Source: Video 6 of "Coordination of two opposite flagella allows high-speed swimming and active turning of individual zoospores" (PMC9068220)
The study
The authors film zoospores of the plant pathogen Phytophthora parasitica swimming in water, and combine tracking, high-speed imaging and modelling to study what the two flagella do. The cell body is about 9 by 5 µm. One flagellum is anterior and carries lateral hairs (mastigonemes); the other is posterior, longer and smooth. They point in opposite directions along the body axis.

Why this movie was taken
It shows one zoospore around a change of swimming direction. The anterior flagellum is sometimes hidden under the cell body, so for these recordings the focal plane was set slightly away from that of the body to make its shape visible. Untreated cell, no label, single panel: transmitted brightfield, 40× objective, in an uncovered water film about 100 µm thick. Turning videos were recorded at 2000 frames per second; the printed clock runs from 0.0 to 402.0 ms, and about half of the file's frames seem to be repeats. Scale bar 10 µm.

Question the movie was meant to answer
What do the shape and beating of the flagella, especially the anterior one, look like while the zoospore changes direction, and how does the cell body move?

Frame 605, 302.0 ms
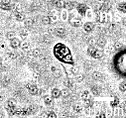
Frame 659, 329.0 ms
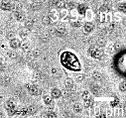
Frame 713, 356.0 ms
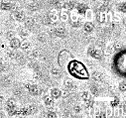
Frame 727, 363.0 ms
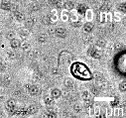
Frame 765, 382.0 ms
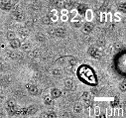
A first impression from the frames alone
The posterior hairpin may be too tight for a limp filament, so active bending may start before the first visible beat. Seen: by 344 ms the flagellum is folded into a smooth hairpin whose limbs are about 5 µm apart (radius about 2.5 µm), while the body swims at only about 200 µm/s. Notes 11-12 treated this as passive folding. Established: relaxed axonemes in other species have bending stiffness of order 1e-22 to 1e-21 N m². At that stiffness, holding such a bend takes tens to hundreds of pN. Viscous drag on a 10-15 µm filament at this speed is only a few pN, and drag on the whole body is about 10 pN. Inference: either dyneins already hold a sustained one-sided bend before rhythmic beating returns near 351 ms, or this flagellum is unusually soft when paused. In the first case the cell may actively carry the flagellum from front to rear, and the pause ends in two stages: static bend, then oscillation. The slight S at 302 ms could be an early sign.

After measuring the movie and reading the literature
Paused zoospore flagellum keeps an unusually tight bend
In one filmed zoospore, the paused rear flagellum folds into a hairpin at the end of a turn and stays tightly folded for at least 8 ms before beating again, although a simple springy filament of ordinary flagellar stiffness would have sprung open; whether motors, unusual softness or sticking to a surface keeps it folded is untested.

What these movies cannot show comes first: there is no direct test of motor activity, of the flagellum's stiffness, or of its distance from the slide. The cause of the fold is untested, and the force argument rests on one turn of one cell.

The fold itself is seen clearly. As the zoospore sets off in its new direction, its paused posterior flagellum points forward beside the body. The body swims past at about 180-250 µm/s, and a loop appears behind the rounded end at 328-330 ms. In 9 of 9 frames from 339 to 347 ms its radius is 2.4-2.6 µm. A kymograph shows no oscillation before about 347 ms, then swings near 110 Hz. The start is not abrupt, because slow sideways motion grows from about 343 ms.

Is this too tight for a limp filament? A model filament was started in the measured 341 ms shape and pulled along the measured path. At 400 pN µm² it opens to 4.2 µm in 4 ms and 5.3 µm in 8 ms; the real loop stays at 2.5-2.7 µm. About 10 pN µm² keeps it closed, or some 30 to below 100 with five-fold drag. Summed microtubules suggest 580 pN µm²; direct stiffness papers could not be opened. So a stiff passive filament in free water is excluded within this model. A soft one is not: 10-30 pN µm² also matches the loop's position and lets a fold form.

The loop stays almost fixed in the laboratory while the body leaves, so the bend rolls tipward (inferred). A bend held at one place on the flagellum would have moved with the body, and the model rejects it. The first reader's mechanism survives only in a changed form.

Three explanations remain: internal holding of a travelling bend (about 40%), drag or adhesion at a surface (about 30%), and an unusually soft flagellum (about 25%). Foreshortening is unlikely, since 17.2-17.3 µm of a mean 20.3 µm is visible.

A fold before beating appears in 1 of 2 other movies. In Video 5 it is gentler, 3.7-4.6 µm over 4 traced frames, so the extreme curvature did not repeat. Video 4 is too faint.

The paper calls the flagellum 'fully stretched' but draws it folded in Fig. 4A6 and 4F. Bends without beating are known in treated sperm (PMC10061002). What is new is a measured case in an untreated zoospore. A stiffness measurement on paused flagella, away from surfaces, would decide.

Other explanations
1. Held by a surface, about 30%: the distal limb drags on or sticks to the slide or the body. FOR: the loop is nearly still in the laboratory; sharp stationary debris suggests the focal plane may be near the slide; the limb lies along the body until about 346 ms. AGAINST: five-fold drag is not enough at 400 pN µm² (R 3.7 µm at 349 ms); pushing contact with the body would open the fold, so adhesion is needed; the distal limb still moves sideways at about 50 µm/s. Depth was not measured; not excluded.
2. Truly soft when paused (about 10-30 pN µm²), about 25%. FOR: reproduces persistence, position and roughly the formation; the gentler fold in Video 5 looks compatible, not modelled. AGAINST: about 20-60-fold below the microtubule-sum estimate, which itself depends on the microtubule value used.
3. Projection of a gentler three-dimensional curve, about 5%. AGAINST: visible length 17.2-17.3 of about 20.3 µm implies average tilt near 30 degrees at most, R up to about 3.5 µm. The length is a population mean and local tilt at the apex is not measured.
4. Artefact: unlikely. Consecutive kept frames differ over the part printed (from about 280 ms), and the loop continues into the posterior beat.

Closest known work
Nearest: PMC10061002 (opened by keyword): in demembranated sperm with a calaxin inhibitor, an initial bend forms but does not propagate, a state likened to the quiescent form of sea urchin sperm. Same: a bend without a normal beat. Different: drug and calcium conditions, sperm, bend stays put; here an untreated zoospore and a bend that rolls tipward. PMC9068220 (source, opened): pause, resumption and a drawn fold; no mechanics. PMC4924999 (opened): axoneme rigidity estimate 580 pN µm²; static curvature 0.23 per µm in beating Chlamydomonas axonemes, against about 0.4 per µm here. PMC11554144 (opened by keyword): Phytophthora tumbling by flagellar desynchronisation; no bend mechanics in the passages read. PMC8048621 (opened by keyword): passive stiffness and counterbends. PMC4919507 and PMC2111438 (direct stiffness work) could not be opened, so measured values were not checked. Left as new: the measured non-oscillating hairpin before beating and its mismatch with a stiff passive filament, in one cell.

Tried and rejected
Bend fixed at one place on the flagellum: modelled, moves the wrong way. Beating already present inside the hairpin: kymograph flat at 330-347 ms while it shows the later 9 ms swings, though slow sideways motion grows from about 343 ms. Five-fold drag or a hinged base to rescue a stiff passive filament: not enough. Strong projection: unlikely on length. Not done: tip tracking through the body halo, internal friction, full body and wall hydrodynamics, depth from the slide, passive fit to Video 5, fit to other turns.

